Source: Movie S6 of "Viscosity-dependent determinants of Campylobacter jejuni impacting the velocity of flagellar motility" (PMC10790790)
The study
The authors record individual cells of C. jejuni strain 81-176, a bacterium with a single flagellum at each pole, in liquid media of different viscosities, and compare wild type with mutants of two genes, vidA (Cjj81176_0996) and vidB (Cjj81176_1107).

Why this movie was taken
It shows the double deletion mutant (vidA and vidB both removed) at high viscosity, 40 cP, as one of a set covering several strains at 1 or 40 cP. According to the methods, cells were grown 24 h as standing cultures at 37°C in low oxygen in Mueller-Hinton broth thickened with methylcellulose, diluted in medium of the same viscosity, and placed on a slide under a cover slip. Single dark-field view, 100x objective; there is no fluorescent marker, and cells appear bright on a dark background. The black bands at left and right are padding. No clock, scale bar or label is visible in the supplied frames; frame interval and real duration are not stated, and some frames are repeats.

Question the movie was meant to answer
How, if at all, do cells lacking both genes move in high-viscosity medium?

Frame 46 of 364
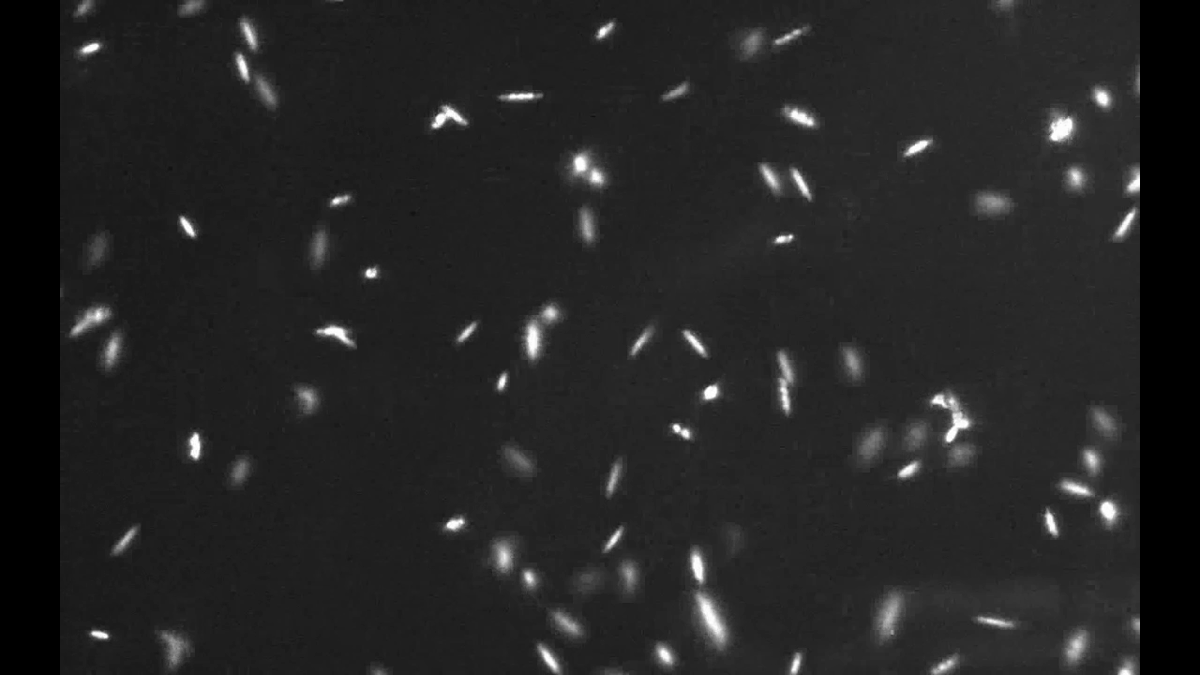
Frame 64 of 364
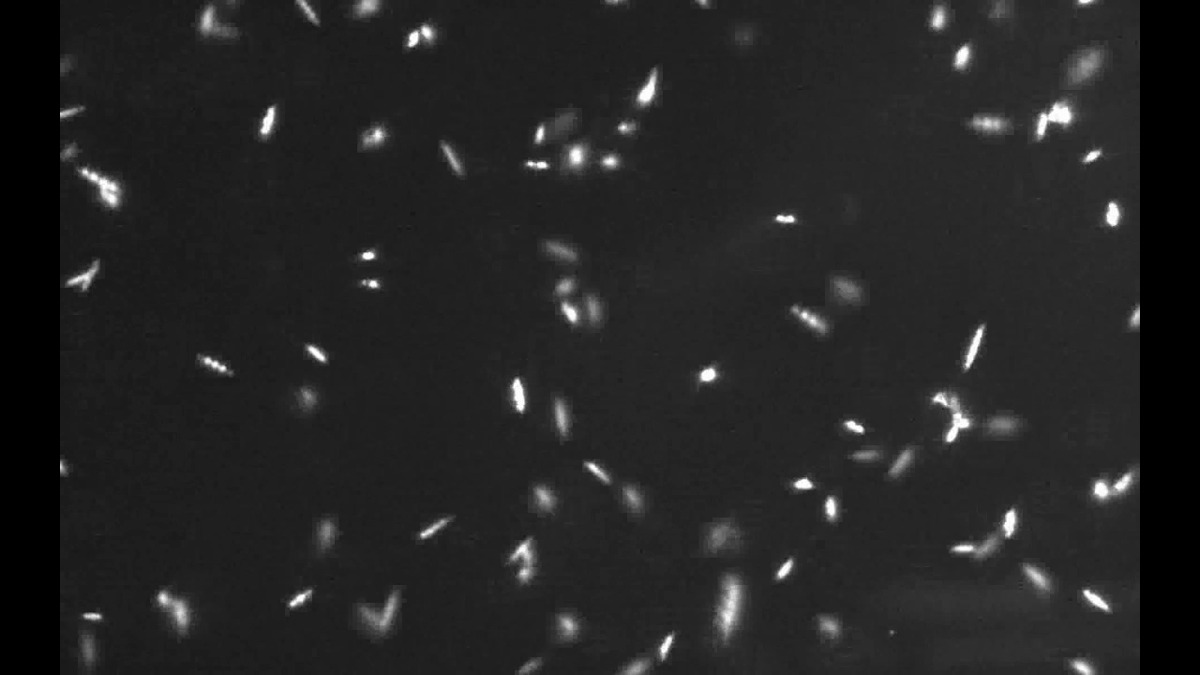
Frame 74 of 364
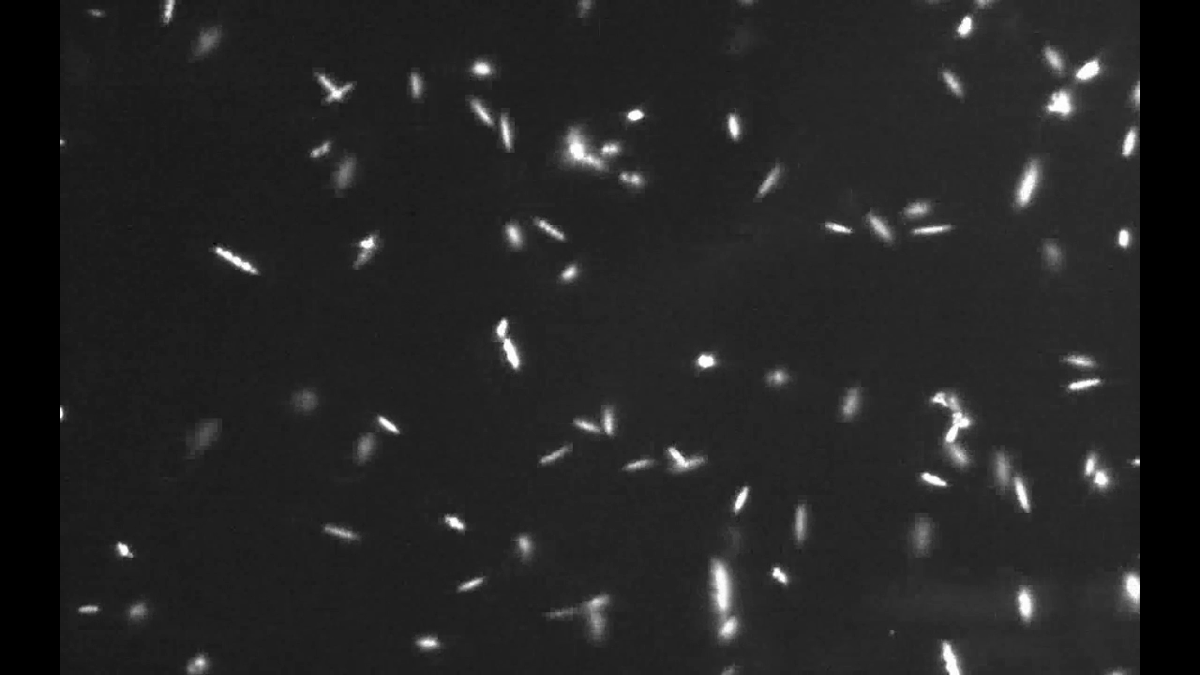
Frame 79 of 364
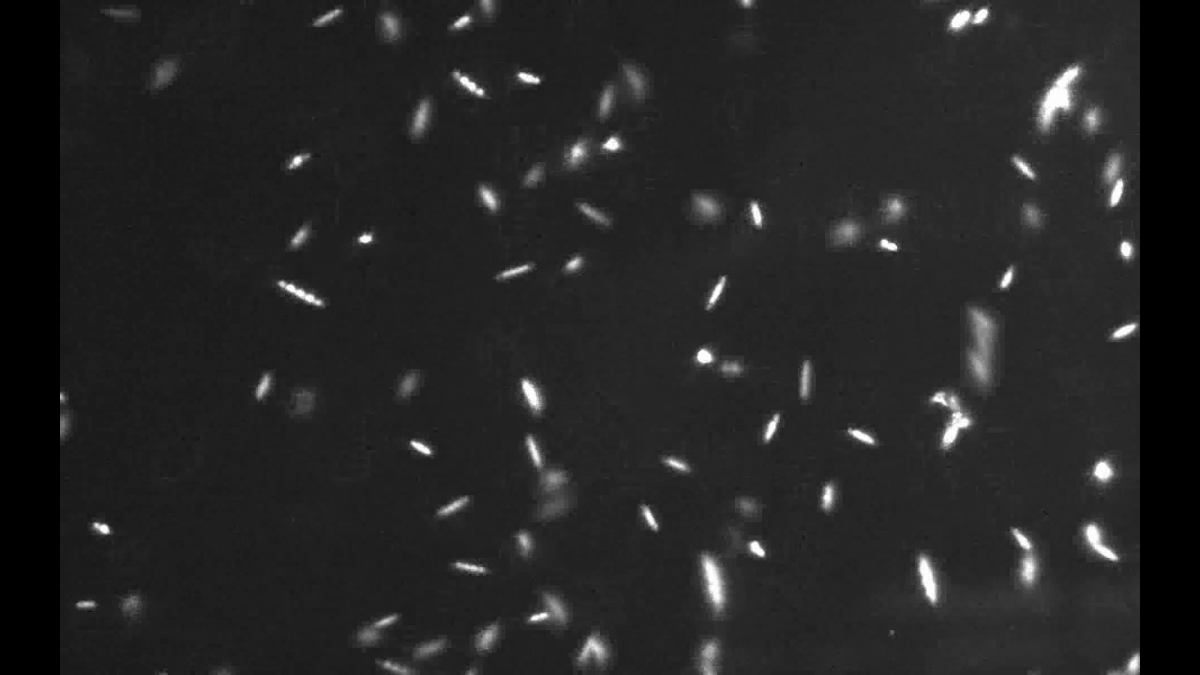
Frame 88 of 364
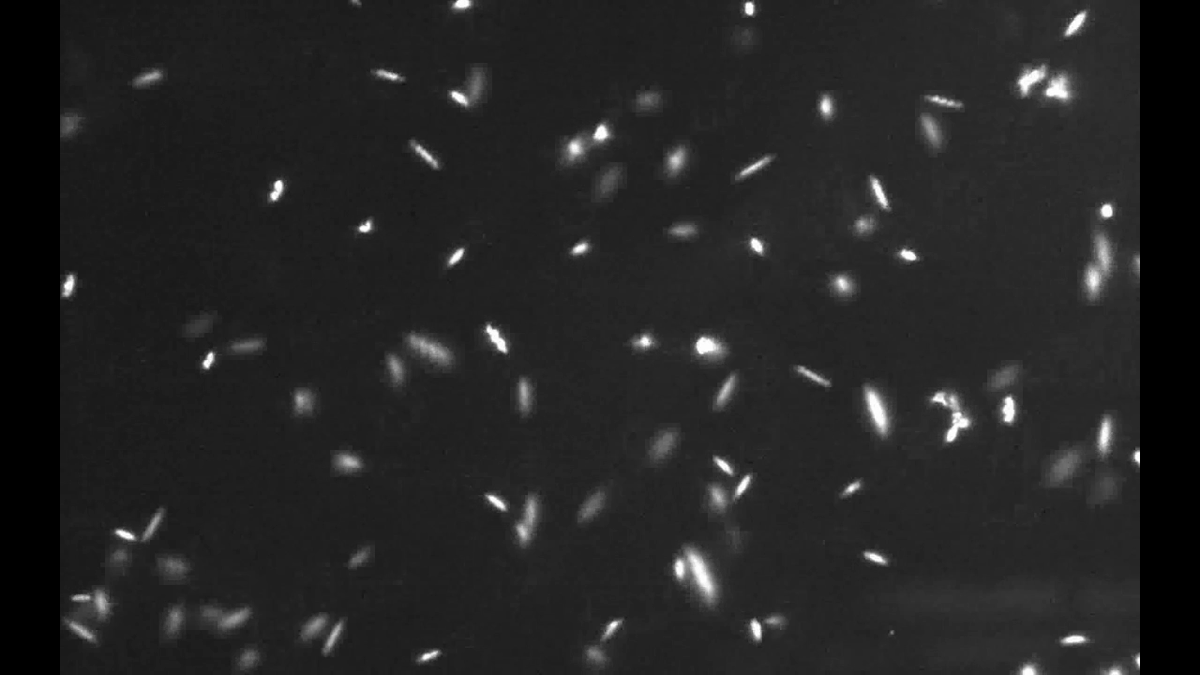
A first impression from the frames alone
The idle rod is not passive: it turns through roughly a right angle in place and then rocks back and forth. The notes call this rod idle, drifting and slightly tilting. The sheets show more. It lies nearly parallel to the lower edge at frames 11-21, is oblique by 32-46 and almost upright by 52-64, while its centre moves little. Its tilt then swings back to oblique by 83-88, upright again near 94, and oblique again by 118. Brownian rotation of so long a rod should be very slow at 40 cP, and steady shear would not obviously make it swing to and fro. Inference: the flagella may have been turning but opposed or misaligned, or one end was transiently held, so motor work became rotation instead of travel. This argues against simple motor stalling. Also, the rod is clearly recognised only from about frame 11, so the summary's 'from the start' is not secure.

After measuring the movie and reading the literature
A drifting long bacterium swings about one end
Before it swims off, one long Campylobacter cell that is only carried along by the fluid turns through about 100 degrees and then rocks back and forth, mostly by swinging one end while the other end stays comparatively steady; whether its own flagella, a passing snag or bumps from neighbours cause this could not be tested.

Two tests that the cause needs cannot be run here: seeing the filaments, and timing matched-length paralysed cells in the same medium. So what follows is one cell's movement; its cause is untested.

The long rod at the lower edge is a single cell, visible from frame 1 until it swims off after about frame 121. It turns 103 degrees by frame 62, swings back to 62-65 degrees by frame 88, returns to 85 at frame 100 and settles at 70 before launch. A later wobble at 109-115 is overlap with a swimmer. This is 1 of 1 focal cells; the only length-matched rod that could be measured in the movie did not turn, and no second case was established in four other movies.

The first reader's 'in place' is wrong: the centre moves two body lengths, at the speed of passive-looking drifters. The cell is carried by fluid.

The requested two-pole test shows asymmetry. The steadiest point lies toward the lower pole in both phases (34 and 32 pixels from centre, pole at about 29), also with contact-prone frames removed. Against this, imposing the measured drift moves the first-phase pivot to 14-24 pixels, with worse residuals; for the rocking it stays at or beyond the pole. The swinging pole leads at launch.

Causes remain open. The comparison rod kept its angle within about 13 degrees for 150 frames, which argues against Brownian turning and shear. But it is motile and was less crowded: 7 of 29 frames with contact, against 32 of 76. All three reversals follow contact within five frames, yet contact is so common (base rate 0.79) that this says nothing either way. Turning is somewhat faster with contact, 2.2 against 1.7 degrees per frame, and continues without it. A briefly held pole could explain the first turn, since that pole then lags the fluid, but not rocking while it moves with the fluid. Flagella working against each other is my preferred reading at about 40%; held pole plus pushes needs no motor and is not excluded.

The general idea is known. In bipolar H. suis opposed bundles slow and reorient cells, and tumbling in place is cited for Magnetospirillum; C. jejuni wraps its leading filament and pauses while switching. The source paper's Figs 2, 6 and 7 and supplement text give velocities and flagellation, not this motion; the Fig S1 picture could not be opened. New is only the geometry and timing in one cell.

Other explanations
1. Pushes or stirring by neighbouring swimmers, about 25%. For: every reversal has a contact within 5 preceding frames (3 of 3), faster turning with contact, more crowding than the comparison rod. Against: base rate of such contact is 0.79, so 3 of 3 is uninformative; correlation of rate with contact 0.21; turning also without visible contact. Contacts above or below focus are not measured.
2. One pole transiently held while the fluid swings the free pole downstream (weathervane), about 25% as the whole or main cause of the first turn. For: steady pole slower than the fluid in frames 7-62; rod ends nearly along the drift with the free pole downstream. Against: in 62-119 the steady pole moves with the fluid while rocking continues, so a bond to glass does not explain the rocking. A combination of 1 and 2 would need no motor and is not excluded.
3. Brownian rotation, under 5%. Against: comparison rod range about 13 deg in 150 frames (n=1, motile). Scale, frame time and local viscosity are unknown, so no calculation is relied on.
4. Steady shear, under 3%. Mean upward drift is similar at x=100 and 780, and a steady shear would not reverse. Some slow objects drifted differently, so local flow is not fully mapped.
5. Two cells, splice or fit artefact, under 2% for the main turn and the first reversal, which are visible by eye.

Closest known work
PMC6158295 (opened in passages), bipolar Helicobacter suis: with both bundles extended or both wrapped, thrusts oppose, speed falls and trajectories reorient, shown with alignment angle against time; it also cites Murat et al. for Magnetospirillum tumbling in place when both flagella take the same form. Same: opposed bipolar thrust giving reorientation instead of travel. Differs: species, bundles seen, no drifting rod pivoting on one pole before launch in the passages read.
PMC7332011 (opened in passages), C. jejuni 81-176 in methylcellulose: leading filament wraps, reversals pass through a stop, pgp1 cells run-pause-run, and how two unwrapped filaments avoid cancelling is called a mystery. Differs: no such turn described in the passages read.
PMC11509676 (search result only): enhanced diffusion of passive colloids among swimmers, relevant to rival 1.
Left as new: only the geometry and timing in one cell, a displaced pivot with rocking before launch.

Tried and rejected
Automatic linking in five movies gave few elongated slow tracks, so no population rate is claimed. Rod fits on two comparators locked onto wrong objects and were discarded; the long comparator was remeasured by anchored segmentation, ignoring frames merged with neighbours (e.g. 181, 283, 316). Enrichment of reversals after contact was tested and is uninformative. The pivot test on the WT+VidB circling body gave no displaced pivot (best points -12 to +12 px), so the method does not always return a pole. Rocking at frames 109-115 rejected as overlap. My earlier 50% for flagella was lowered after checks. No micrometre or second values are claimed.

